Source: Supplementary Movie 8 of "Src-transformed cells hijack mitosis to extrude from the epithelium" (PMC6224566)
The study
The authors switch on the oncogene vSrc in scattered cells of the enveloping layer (EVL), the simple squamous epithelium covering the early zebrafish embryo, and ask what becomes of these cells among normal neighbours and how the cell cycle is involved.

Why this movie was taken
It follows a cell cycle marker in vSrc cells; a companion movie shows the control with myr-Cherry alone. Embryos carry Krt18:CcnB1-GFP (green, Cyclin B1-GFP made in the EVL; Cyclin B1 builds up from late S phase through G2 and is rapidly degraded in mitosis) and Krt18:KalTA4-ERT2, a tamoxifen-inducible activator. They were injected with UAS:myr-Cherry-vSrc, so vSrc cells are labelled red, mosaically; green cells without red are neighbours not visibly expressing the construct. Tamoxifen was added at 50–70% epiboly and embryos were mounted about 2 h later, around tailbud stage. Confocal imaging, single merged panel, 80 frames. Movies were taken over 8 h; the frame interval is not stated and no clock is printed. Scale bar 10 µm.

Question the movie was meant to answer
How do the level and location of Cyclin B1-GFP change over time in vSrc-expressing cells, and what do those cells do meanwhile?

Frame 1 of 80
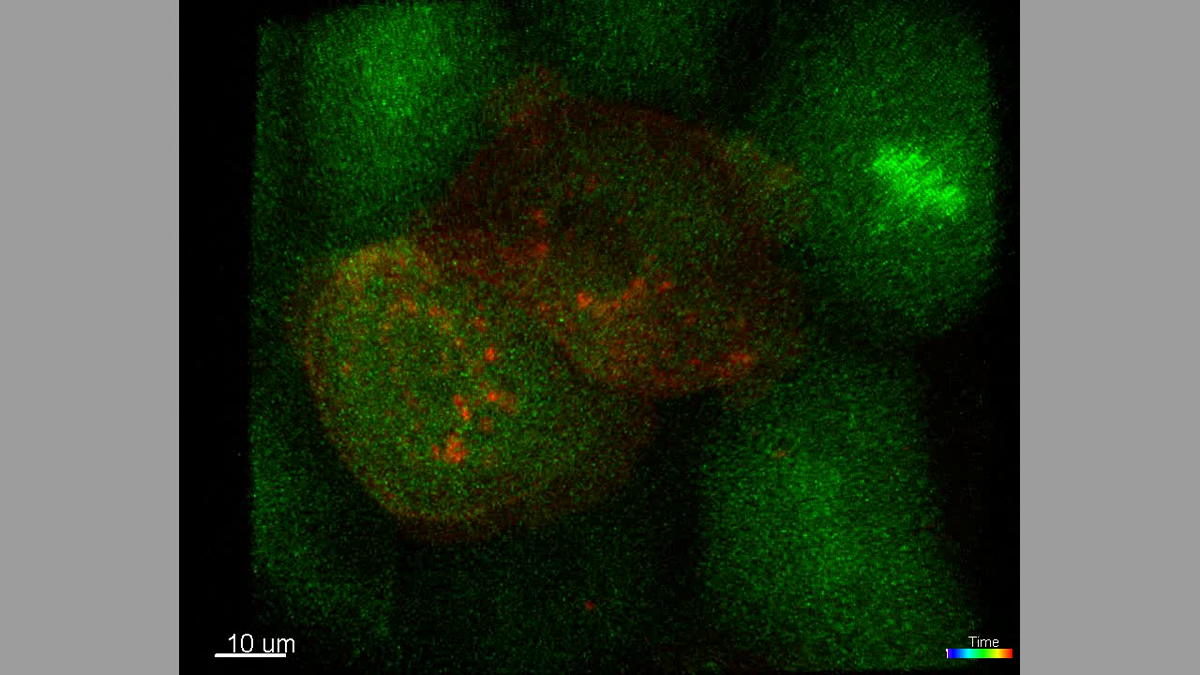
The enveloping layer is a one-cell-thick epithelium of broad, flat cells, sealed by apical tight junctions, that covers and protects the embryo. Its cells still divide at this stage. Cyclin B1 accumulates from late S phase through G2, mostly in the cytoplasm; with Cdk1 it drives mitotic entry, moving into the nucleus at prophase, and APC/C-directed destruction then allows mitotic exit. vSrc is a constitutively active tyrosine kinase that, in other epithelia, disturbs adhesion and the actin cortex. The experiment asks whether it also changes this cycle, and whether cycle state bears on a cell's fate among normal neighbours.

At the start, apparently two adjoining vSrc cells lie within the sheet, marked by myr-Cherry along their edges, in thin lobes that reach past those edges, and in internal puncta, probably endosomes carrying membrane-anchored protein. They differ in Cyclin B1: the lower-left cell holds a moderate, diffuse pool, suggesting S/G2, while its partner has little, as expected in G1 or early S, although reporter expression and cell thickness may also vary. Neither shows the marker concentrated in a nucleus or on a spindle. Their unlabelled neighbours also vary; one concentrates Cyclin B1 in a bright, irregular mass, either a nucleus that has just taken it up or protein on chromosomes and spindle, so it is entering or already in mitosis, before cyclin destruction. Both vSrc cells still seem to be in the layer, though this view cannot show their height.

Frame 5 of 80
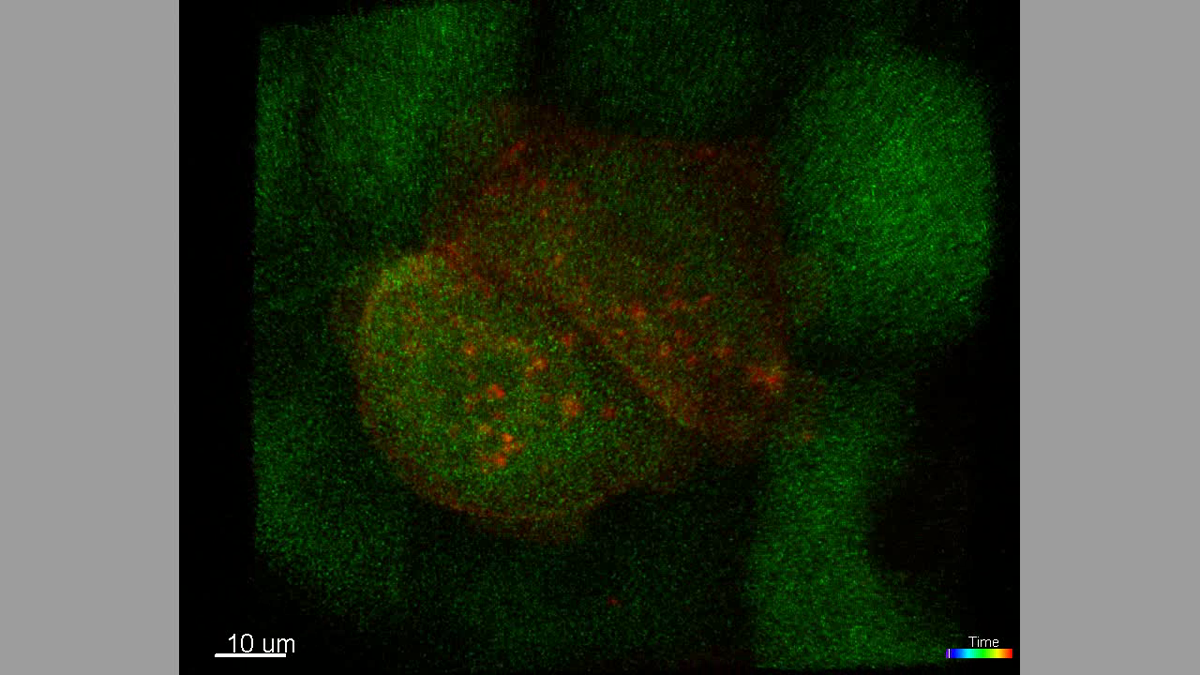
A neighbour without visible vSrc passes into mitosis: its concentrated Cyclin B1 spreads through the cell while most of the protein stays. The bright mass blurs by frame 2 and has dispersed by frames 3–5, yet the cell remains brightly and diffusely labelled, with no cleavage furrow. In cultured cells Cyclin B1 enters the nucleus just before the envelope breaks down (PMC3594322), so the simplest reading is a late-prophase nucleus releasing its cyclin at envelope breakdown. Destruction after metaphase should instead have drained the whole cell; a focal shift could contribute to the blurring.

Neither vSrc cell shows comparable relocalization. The lower-left cell keeps moderate, diffuse Cyclin B1 and its partner remains low, so neither visibly enters mitosis. Their shared contact straightens and their outlines change, probably through shifting cortical tension in a moving sheet, while thin myr-Cherry lobes come and go around both and the puncta rearrange, consistent with vesicle traffic. Cells carrying myr-Cherry alone put out similar thin lobes in the companion control, so these need not report vSrc. Both cells remain broad and attached, with no clear extrusion.

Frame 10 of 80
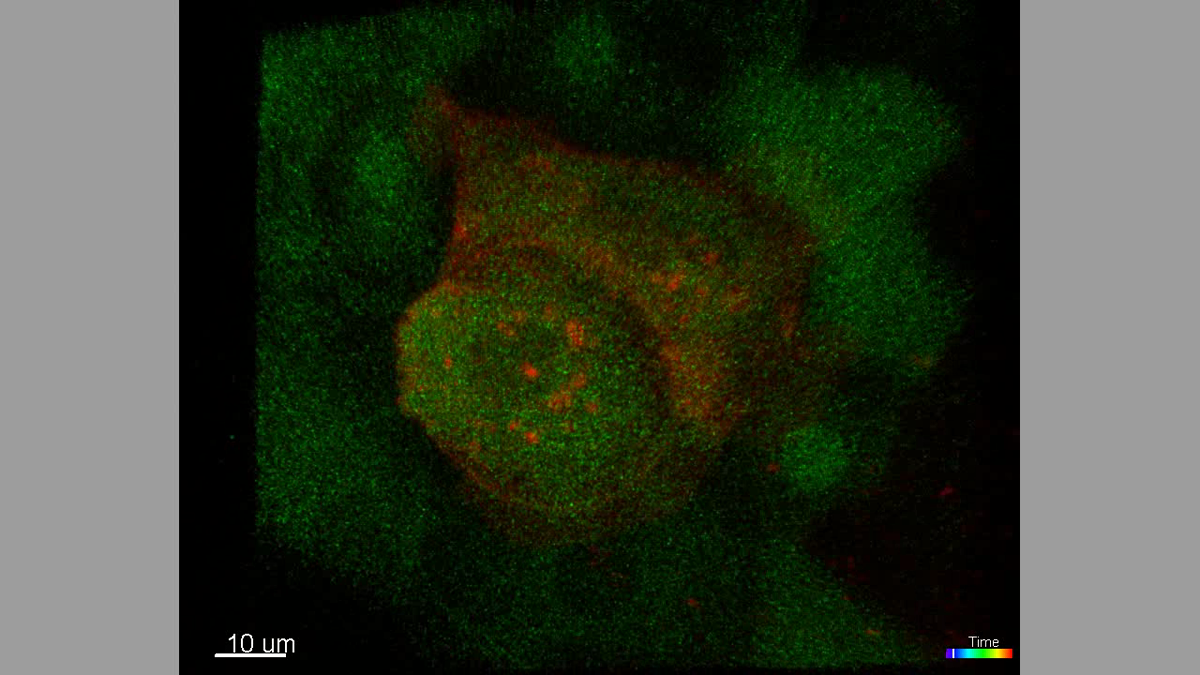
The neighbour without visible vSrc now goes through metaphase and begins to divide. After its Cyclin B1 has spread through the cell, a short thin bar of it shows at frame 6, perhaps on the metaphase spindle or chromosomes. The cell then dims to roughly two thirds, elongates, and by frame 10 is indented by a cleavage furrow. The sequence fits APC/C destroying Cyclin B1, Cdk1 activity falling and the actomyosin ring starting to close, about nine frames after the presumed envelope breakdown.

The lower-left vSrc cell stays in interphase, most likely S/G2. Its Cyclin B1 surrounds a darker, nucleus-sized area, so the protein remains cytoplasmic, with myr-Cherry puncta gathered around it as perinuclear endosomes would be. Its outline grows rounder while the vSrc partner curves around it, perhaps reflecting higher cortical tension, but neither cell has clearly left the sheet.

Other neighbours lose cytoplasmic Cyclin B1 over these frames and are left with faint round nuclei; one drops by more than half between frames 4 and 7. Several such nuclei persist, which argues against synchronous prophase and fits cells that have recently left mitosis, although movement through focus could add to the dimming.

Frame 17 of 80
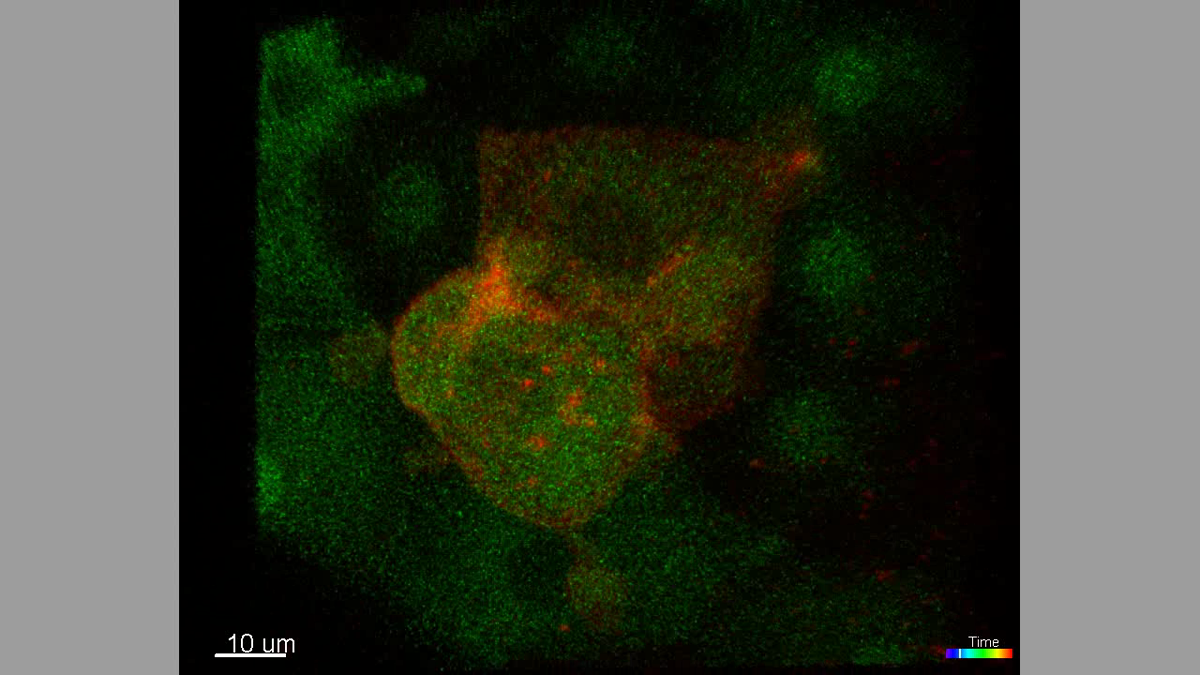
The vSrc cell with more Cyclin B1 is contracting into a more compact shape while staying in interphase, most likely S/G2. The faint, thin myr-Cherry fringe that borders both vSrc cells is most extensive below this cell, where it spreads beneath or over neighbours around frames 11–13, then draws back, leaving small bulbs, one on a thin stalk, by frames 15–17. These look like retracting lamellae rather than fragments. Cells with myr-Cherry alone in the companion control also extend thin fringes, so the fringe itself is probably normal; the withdrawal of the cell body away from it could reflect Src-driven loss of anchorage, which nothing here reports directly. Its Cyclin B1 stays diffuse; any slight brightening may simply reflect a thicker cell. Membrane marker gathers where the two vSrc cells meet, probably as folded or overlapping membrane. The partner also draws in and puts out lobes, with low Cyclin B1 around a dark nucleus. Neither cell has clearly left the layer.

The dividing neighbour without visible vSrc finishes: two cells with dim cytoplasm and weakly labelled nuclei replace it by frame 13, as expected after cyclin destruction. Faint nuclear signal therefore probably marks post-mitotic, low-cyclin cells here, rather than prophase.

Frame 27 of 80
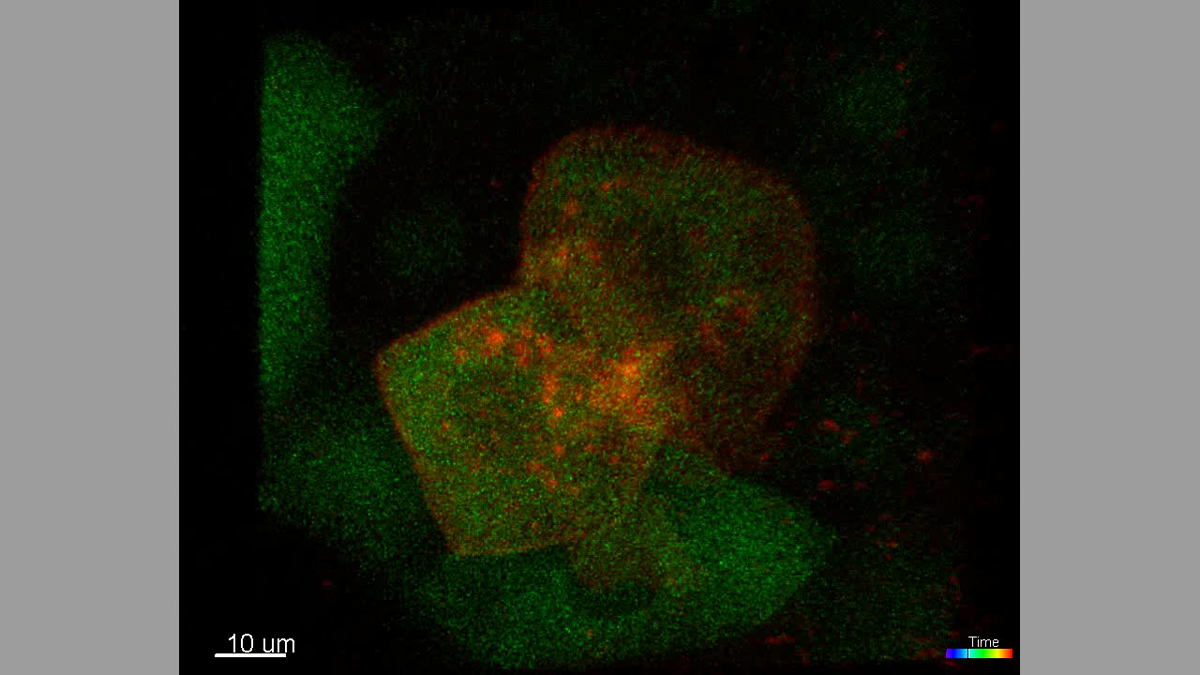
Both vSrc cells keep remodelling their cortex without entering mitosis, and they swap shapes. The cell with more Cyclin B1 goes from rounded to angular with straight edges by frames 24–27, as if pulled taut between a few attached corners, while its angular partner becomes smoothly domed by frame 22. The earlier compaction was therefore not a steady step toward extrusion. The side bulb is gone by about frame 20, and the stalked one gives way to a faint, changing fringe over or under the neighbour below, which favours dynamic protrusions over cell fragments.

Cyclin B1 stays diffuse and excluded from a dark nucleus in both cells, without a clear rise, so the first still looks like S/G2. Its myr-Cherry puncta cluster on the side facing the partner, probably endosomes gathering near the centrosome.

The neighbour below without visible vSrc brightens around its dark nucleus, consistent with cyclin accumulation toward G2, although focus could contribute. Faint nuclei elsewhere fade, perhaps through focus or bleaching.

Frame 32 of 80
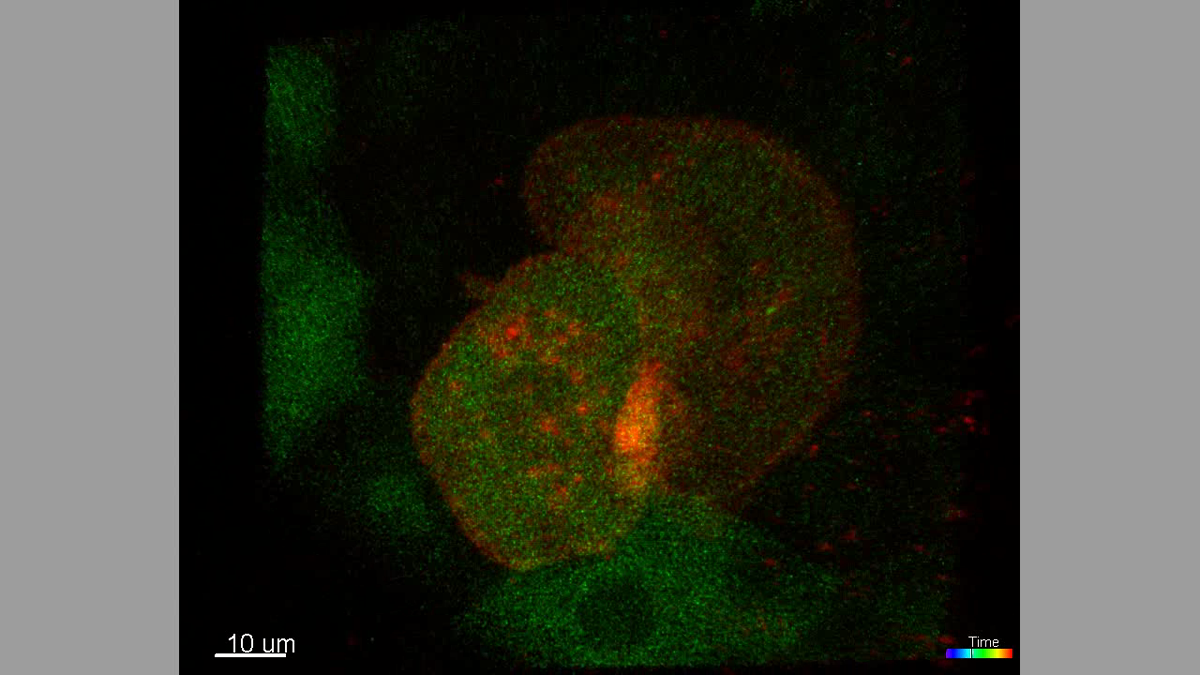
The vSrc cells cycle through extension and contraction rather than advancing into mitosis. As the fringe over or under the lower neighbour withdraws by about frame 30, a new lobe emerges beside the vSrc–vSrc contact at frame 28. It broadens through frame 30, then narrows to a necked knob and a small stub by frame 32. Overlap hides which cell made it, but its quick growth and withdrawal suggest a short-lived protrusion that failed to hold its attachment. The cell with more Cyclin B1 loses its corners and rounds again, its partner spreads into a crescent around it, and myr-Cherry condenses at their contact, consistent with folded or overlapping membrane.

Cyclin B1 remains diffuse in both cells, without nuclear accumulation or abrupt loss. The partner now carries one small, persistent Cyclin B1 spot in its cytoplasm. Cyclin B1 binds centrosomes in mitotic cells (PMC3594322), so this may be a centrosome in a cell already past G1, despite its low overall signal.

A neighbour at the edge of the field divides meanwhile: a dark constriction crosses it at frame 30 and separates two cells by frames 31–32. An ordinary cell thus goes through cytokinesis while the vSrc pair, with cyclin in hand, does not. Neither vSrc cell has clearly been extruded.

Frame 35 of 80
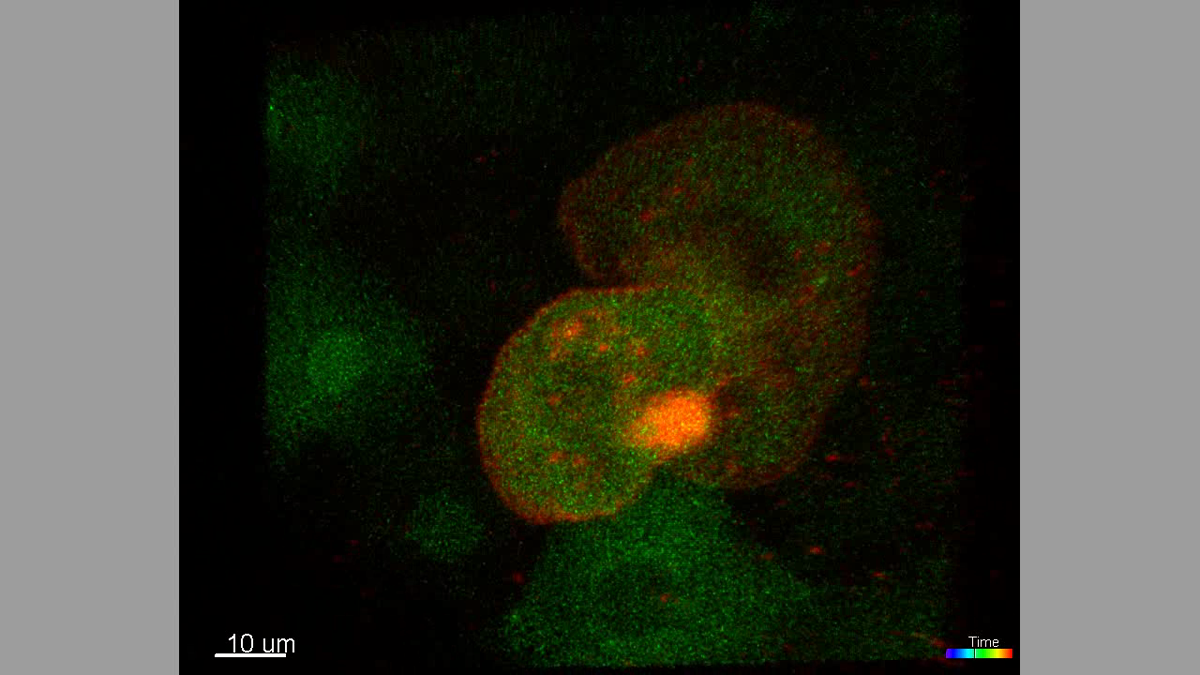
The vSrc cell with more Cyclin B1 contracts further while still in interphase. Its area shrinks by roughly a fifth and its long axis by about a tenth between frames 32 and 35, its free margin becomes a smoother, sharper myr-Cherry rim, and its side stub is gone by frame 33, consistent with cortical tension pulling in poorly anchored edges. Its Cyclin B1 grows brighter only about as much as the area falls, so the protein is being concentrated rather than newly made, and it still surrounds a dark nucleus; this rounding is not mitotic. Its partner remains wrapped around it, low in Cyclin B1.

The strip of membrane marker at their contact gathers into a bright, compact body by frame 34. It also carries GFP signal, so it is probably a thick, membrane-rich fold or retracted lobe containing cytoplasm rather than vesicles alone, unless Cherry bleeds through. It could precede detachment, but neither cell has clearly left the layer.

The two daughters of the neighbour that has just divided at the edge of the field lose much of their diffuse Cyclin B1, and weakly labelled nuclei emerge in them, first in one at frame 33. This is what mitotic exit looks like in an unaffected cell: a decline over several frames after the furrow, with a nuclear remnant left behind.

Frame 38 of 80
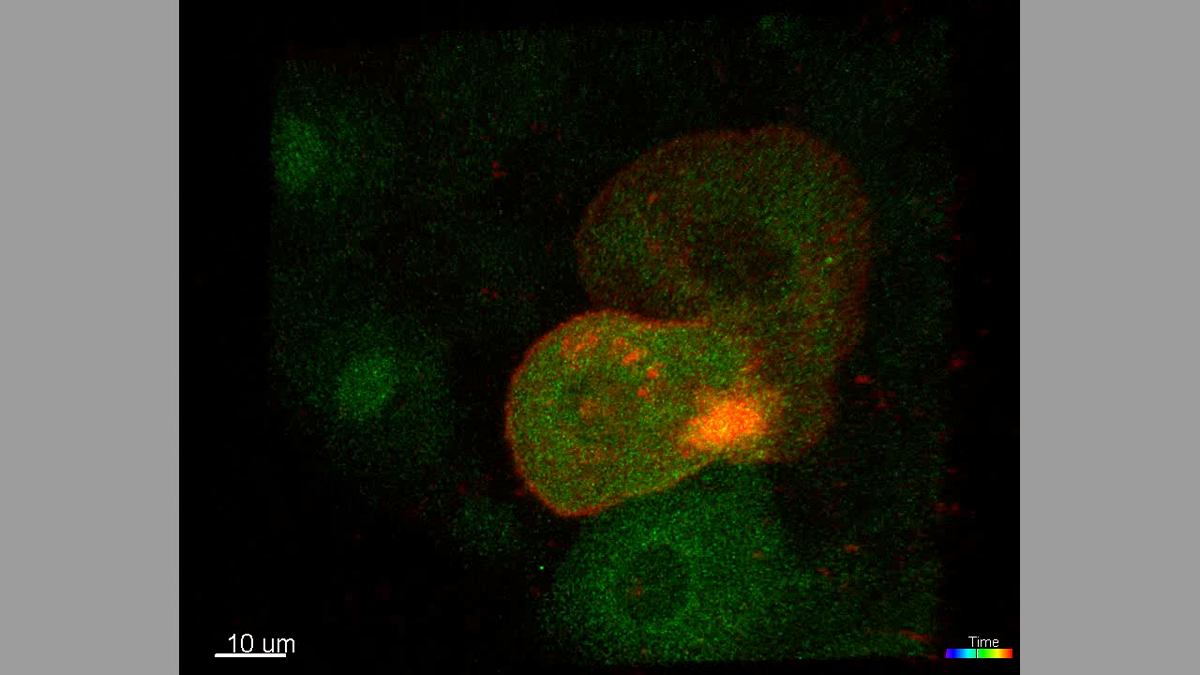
The vSrc cell with more Cyclin B1 changes from round to pear-shaped, tapering toward its partner, as its free margins pull in while that end stays held. The membrane-rich body persists at the narrowing tip and moves outward with it, away from the nucleus. This favours a stable fold or attachment site over a lobe being reabsorbed; it could equally be apical membrane gathered by local constriction, but this view cannot show depth. The lower margin straightens progressively, whereas the upper shoulder indents and flattens from frame to frame, suggesting fluctuating tension there.

The partner withdraws the lower arm of its crescent to a small lobe beyond the body, becoming more compact itself. Neither cell has clearly left the layer.

Cyclin B1 remains diffuse around a faint, dark nucleus in the tapering cell and low in its partner, so this contraction is still interphase behaviour. The lower neighbour without visible vSrc also keeps Cyclin B1 outside a well-defined nucleus, consistent with G2 rather than mitosis.

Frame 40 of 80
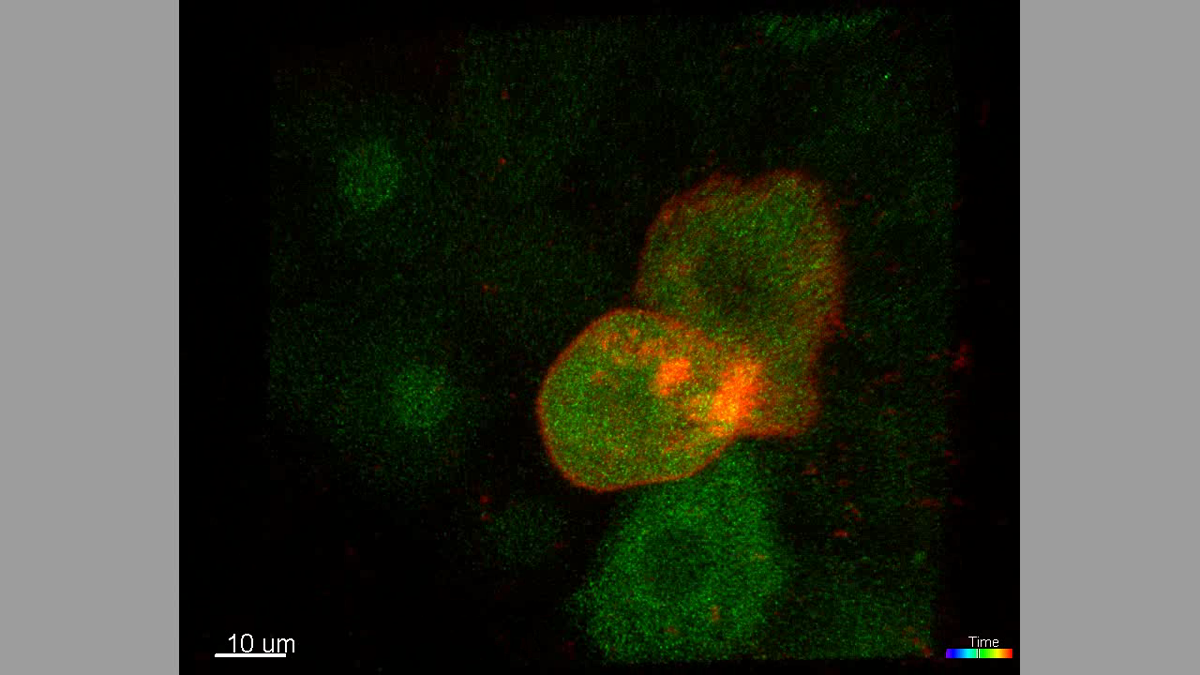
The partner vSrc cell now contracts sharply. Its area falls by about 40% in two frames, and by frame 40 its free margin is dented and ragged, as if membrane were buckling while the cortex pulls in faster than surface can be removed. The cell with more Cyclin B1 shortens too, losing most of its pear shape. Two nuclei of neighbours without visible vSrc shift roughly 8–14 µm toward the pair, and the lower neighbour's nucleus about 6 µm the same way. The surrounding sheet is therefore moving with the collapse, whether pulled by the vSrc cells, pushing on them, or partly drifting as a whole.

The membrane-rich body spreads into a band along the vSrc–vSrc contact, supporting a junctional fold, while a second myr-Cherry cluster condenses inside the cell beside the nucleus, probably merging endosomes.

Cyclin B1 stays diffuse in both. The partner looks about half as bright again, but its summed signal does not rise and its membrane marker brightens as well, so contraction concentrates existing protein rather than the cell making more. The lower neighbour without visible vSrc also narrows and keeps a clear dark nucleus, so it is not visibly entering mitosis. Neither vSrc cell has clearly been extruded.

